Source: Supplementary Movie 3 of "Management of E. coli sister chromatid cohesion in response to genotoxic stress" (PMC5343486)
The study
The authors damage the DNA of Escherichia coli with mitomycin C (MMC) and test how contacts between sister chromatids are managed during repair, and what the SOS-induced protein RecN does in it.

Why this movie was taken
It follows one chromosomal locus and the whole nucleoid together in the same live cells during MMC treatment (10 µg/ml). The cells carry a parS site at the ori-3 locus, 450 kb from oriC, bound by a fluorescent ParB fusion (YFP in the related experiments; apparently the green or yellow spots), and the nucleoid protein HU fused to mCherry, which marks all the DNA (apparently red). The strain appears to be otherwise wild type, though the caption does not say so. It is a single panel showing a small group of cells. The general method is an agarose pad containing MMC, spinning-disk confocal, 100x, 30 °C, one image every 3 min for up to 2 h; the file has 30 frames and the exact start time is not stated for it. There is no printed clock or scale bar.

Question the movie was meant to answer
During MMC exposure, how do the number and position of the locus spots and the shape and arrangement of the nucleoids change in each cell, and how are the two related in time?

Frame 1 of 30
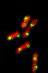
Each of these E. coli cells carries its chromosome as a nucleoid, DNA folded together with proteins such as HU, whose mCherry fusion outlines the whole mass. ParB gathered on parS marks one locus, ori-3, on that mass. Normally forks leaving oriC copy this locus fairly early; the two sister copies stay together for a time, then separate toward opposite cell halves, with the bulk DNA following before division.

Mitomycin C attacks this cycle by crosslinking the two DNA strands, which blocks forks and leads to breaks. In other work, RecA filaments on the exposed single-stranded DNA trigger the SOS response, which induces RecN, a cohesin-like SMC protein, and SulA, which blocks division. Because recombination needs an intact sister as template, the movie asks whether already separated copies and nucleoids come back together.

At this point segregation still looks largely normal. At least three cells hold two well-separated ori-3 foci toward opposite ends of an elongated nucleoid, so that locus has been copied and its sisters parted. Beside the top cell, two smaller DNA masses lie end to end with one clear focus each: either sister nucleoids already segregated within one cell, or two separate cells. Several nucleoids look extended or two-lobed, with no obvious central compaction. The exposure time is unknown, so damage may already have begun.

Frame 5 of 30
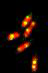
Sister chromosomes are being drawn back together: ori-3 copies that had separated approach each other, and in some cells the DNA carrying them shortens too, the reverse of normal segregation. In the leftmost cell, the inner focus leaves its end of the nucleoid, moves inward over successive frames and ends up beside, or merged with, its sister. In the lowest cell, the foci close to less than half their starting distance while the HU-marked nucleoid shortens by about a quarter. At the stated interval this takes about 12 min. Locus and bulk DNA contracting together argues against simple jitter, although a focus leaving the focal plane could mimic a merger.

The response is uneven. The top cell keeps its foci apart until the last step, when they draw closer. In the cell below the leftmost one the nucleoid shortens by roughly 15%, but the foci draw closer, then part again.

Next to the top cell, the two DNA masses that began apart now form a nearly continuous body, and their foci come close before parting. They are probably sister nucleoids rejoining in one undivided cell, but without cell outlines, neighbours touching is possible. In other work RecN promotes both sister contact and nucleoid compaction after mitomycin C (PMC10165496), so it may be acting here; this movie cannot show RecN itself.

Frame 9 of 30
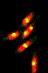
Sister ori-3 copies are now together in most cells, and the nucleoids under them are short, so locus pairing and DNA compaction coincide. In the top cell, the separated foci draw close and end as one bright focus near mid-nucleoid. The lowest cell's pair closes completely, though one end of that cell leaves the field, and the leftmost cell's paired copies settle at the nucleoid's middle. In the cell below it, foci still far apart become a single central focus within one interval, about 3 min. Such an abrupt change could include a copy leaving focus, but the same outcome in four cells favours real pairing.

The exception is the cell next to the top one: its copies meet briefly, then part again. Its DNA is now one body only about two-thirds as long as the span of the two original masses, strengthening the reading of rejoined sister nucleoids.

Diffuse ParB now shows cytoplasm beyond the HU-marked DNA, clearest at the free ends of the leftmost and lowest cells, so the DNA no longer fills these cells. This is moderate compaction, not collapse into a small central ball. When a break is cut elsewhere on the chromosome, both sisters also move to mid-cell and pair within about 9 min (PMC8443446). RecN probably helps hold sisters here; in the study's recN movie, foci come close but separate again, so approach alone does not need it.

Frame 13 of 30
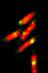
The nucleoids are now spreading out again from their compact state, and sister ori-3 copies behave as loosely held, mobile pairs rather than locked at mid-nucleoid. HU-marked DNA stays continuous but lengthens by roughly 20 to 40% in four cells within about 12 min. That is faster than the growth of a wild-type cell in the study's companion movie, about 8% over the same number of frames, so the DNA is probably decompacting as well as following cell growth.

In the cell below the leftmost one, the merged focus travels to one nucleoid end, splits briefly into two neighbouring spots, then closes again. That brief splitting supports two sisters moving together and makes loss of one copy from focus less likely. The lowest cell keeps one main focus.

The top cell's central focus loosens, and a spot ends at the nucleoid edge with only diffuse signal left in the middle, so its pairing was probably reversible. The neighbour's copies remain apart, though faint. ParB dims there and in the leftmost cell, so focal drift or bleaching makes copy counts unreliable. Mid-nucleoid is therefore not a stable endpoint for the locus.

Reopening of the DNA while the pair in one cell stays together suggests that RecN contacts, if present, can hold sisters near each other without keeping the whole nucleoid compact.

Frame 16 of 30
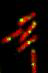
The paired sister ori-3 copies are coming apart again in several cells, so contact between them looks like repeated, short-lived encounters rather than lasting fusion. The lowest cell's single focus gives way to two, one at the nucleoid end and one well below it. The top cell again shows a second, fainter copy far from its bright focus. In the cell below the leftmost one, the pair splits, and brightness shifts from the copy at the nucleoid end to the inner one, leaving weak signal at the end.

The neighbour of the top cell now has a mid-nucleoid focus plus a possibly double signal at one end. A third copy would imply further replication, but one frame cannot establish that.

ParB brightness alternates between copies, so some mergers I called complete may have had one sister out of focus.

HU-marked DNA keeps spreading and reaches into ends that had been DNA-free. The leftmost nucleoid stretches within an interval or two and thins just inside its focus, which now lies toward the outer end; in the cell below, a dim lobe of DNA extends beyond the inner focus. The bulk DNA is therefore loosening at the same time as the loci part. RecN bridges, if present, probably turn over.

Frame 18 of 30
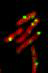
Sister ori-3 copies remain parted in several cells, and the gap widens most clearly in the cell below the leftmost one: a bright focus appears at the nucleoid end while the mid-nucleoid copy persists but fades, putting the two far apart. The top cell's bright copy moves inward from near one end, and a weaker copy shows again toward the other. The leftmost cell keeps one focus in its outer half, so its copies are still together or one is unseen. The lowest cell, with two foci before, now shows one clearly.

The neighbour of the top cell resolves two foci near one end, with only faint signal left at mid-nucleoid. Having shown at least three spots over successive frames, it probably carries more than two copies, suggesting that some replication has passed this locus despite MMC.

HU-marked DNA in the neighbour and in the cell below the leftmost one is now about twice as long as at its most compact, far more than growth in the companion wild-type movie, so the nucleoids have largely decompacted. Passing thin places appear along them, some beside an ori-3 focus.

Several foci sit at the edge of the DNA, perhaps on loops pushed outward, although movement between channel exposures could add to this. Repair may be releasing sisters, but loosening of RecN contacts without completed repair would look the same.

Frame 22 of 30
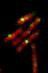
The HU-marked DNA is now dividing into separate masses in two long cells, so the nucleoid begins to follow the loci apart. In the cell below the leftmost one, a gap opens beside the mid-nucleoid ori-3 focus, while a second, fainter focus lies on the far mass. In the neighbour of the top cell, DNA thins near its inner focus and breaks into lobes. Sister nucleoids are probably separating again, either because repair has removed some links or because RecN contacts have loosened.

The neighbour also shows three ori-3 foci at once, supporting more than two copies and thus replication past this locus.

The top cell's copies part again, then only one stays bright. Its nucleoid looks suddenly shorter, but the DNA ends at a straight cut made by image compression, so this is no sign of renewed compaction. The lowest cell's focus fades as its DNA dims, probably from focal drift or bleaching rather than locus loss. The leftmost cell keeps one focus in its outer half.

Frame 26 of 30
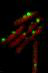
Separation of sister ori-3 copies is now visible in the leftmost cell, which had shown one focus since its copies merged. A second ParB focus resolves near mid-nucleoid while the first stays at the outer end. It lies at a notch in the HU-marked DNA, whose two masses suggest that sister nucleoids are beginning to part.

The long cell below keeps DNA on both sides of its gap. Its mid-nucleoid focus fades while signal strengthens on the far part, where one focus is clear by the end and a second is only hinted at.

Separation is not uniform. The top cell's copies draw close again, ending as a bright focus beside a dimmer one. Its neighbour shows three foci in a row, supporting extra copies, then mainly one, so resolved counts still change within minutes. Weak or renewable sister contacts could explain this, as could movement through the focal plane.

The top nucleoid is long, so no cell has returned to the compact state. HU is dimming throughout, which makes shallow gaps in the DNA harder to judge. The lowest cell's focus reappears, confirming that its locus was not lost.

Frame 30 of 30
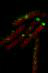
Sister ori-3 copies are still meeting and parting as the movie ends, so the late separation is not a completed, one-way segregation. In the leftmost cell, the outer copy moves toward the mid-nucleoid one. Only one focus is clear about 6 min after the start of this interval, then weak foci lie apart again. The top cell's close pair opens, returns to one dominant focus and fades. The separation I reported in the leftmost cell was therefore not yet settled.

HU-marked DNA looks more lobed in the middle cells, yet their long nucleoids have not condensed into compact central bodies. Sister links are probably loosening as some repair proceeds, but these lobes cannot show that repair is finished.

Where the nucleoid ends crowd together, several foci appear briefly. Some may belong to touching cells, which weakens my earlier inference of extra copies. The lowest cell's ParB signal becomes too faint and broken up to count.

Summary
In E. coli, sister copies of a replicated locus normally separate and the bulk DNA follows. Mitomycin C crosslinks DNA, and repair by recombination needs an intact sister. At the start, most cells held two separated ori-3 foci. By about 12 min (nominal, 3 min per frame; time since MMC addition unknown), sisters were approaching, some nucleoids had shortened by roughly 15 to 25%, and two HU-marked masses beside the top cell formed one nearly continuous body, probably rejoined sister nucleoids. By 24 min, four of five nucleoids showed one focus near the middle, and DNA-free ends had appeared in several cells: moderate compaction. From about 30 min the nucleoids spread out again, roughly doubling in length by 51 min in two cells, while pairs moved, loosened and, by 45 min, reopened in several. Around 60 min gaps opened in two long nucleoids, and by 75 min the leftmost was also lobed. Loci still met and parted at 87 min. In other work RecN promotes sister contact and compaction after MMC (PMC10165496); here its role, and repair itself, are inferred.

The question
The movie answers partly. Resolved foci go from mostly two per nucleoid (frame 1) to one in four of five (frame 9), then back to two or more in several (frames 16–22). Position shifts from opposite halves to near the middle, then becomes variable. Nucleoids contract, with one possible rejoining (frames 1–9), extend again (frames 10–18), then become lobed or gapped (frame 22). Locus pairing thus coincides with a contracted nucleoid, and locus separation accompanies its re-extension and generally precedes lasting splits in the DNA. The study's microfluidic movies show the same order in wild type after an MMC pulse, shortening then lengthening, with little shortening in recN. Focal drift, dim ParB, missing cell outlines, compression and the lack of an untreated control limit counts and lengths. The lowest cell partly leaves the field, and frame 30 is too faint and crowded to settle the outcome.

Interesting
Sister contact appears reversible: foci meet and part within a few frames. In a companion wild-type movie the pair also opens briefly but stays at mid-cell to the end; in the recN movie foci come close yet separate again. Approach may not need RecN, while holding might. Confidence is moderate, because each companion shows one cell and focal movement can mimic merging. Faster three-dimensional imaging of many wild-type and recN cells would test it.

The nucleoids re-extend faster than cells grow: about twofold between frames 8 and 18 in two cells, against about 17% growth in the companion wild-type cell. Decompaction as repair proceeds would explain it; better focus or threshold effects could add. Confidence is moderate. A membrane marker and a stable DNA dye would settle it.

Cells respond unevenly: the top cell's neighbour keeps two foci at frame 9 while the others show one, and it later shows three. It may have a different damage load or replication stage, with replication continuing past the locus. Confidence is low for extra copies, since cells crowd together. Membrane outlines, an SOS reporter and a replisome marker would help.

Foci often lie at the edge of HU-marked DNA, and late bright ones lie beside rather than on it (frame 30). The locus might sit on loops extending from the main mass, or local DNA might be too sparse to see. Confidence is low, because sequential exposures and fading HU could produce this. Simultaneous two-channel imaging with a DNA dye, with and without MMC, would decide.

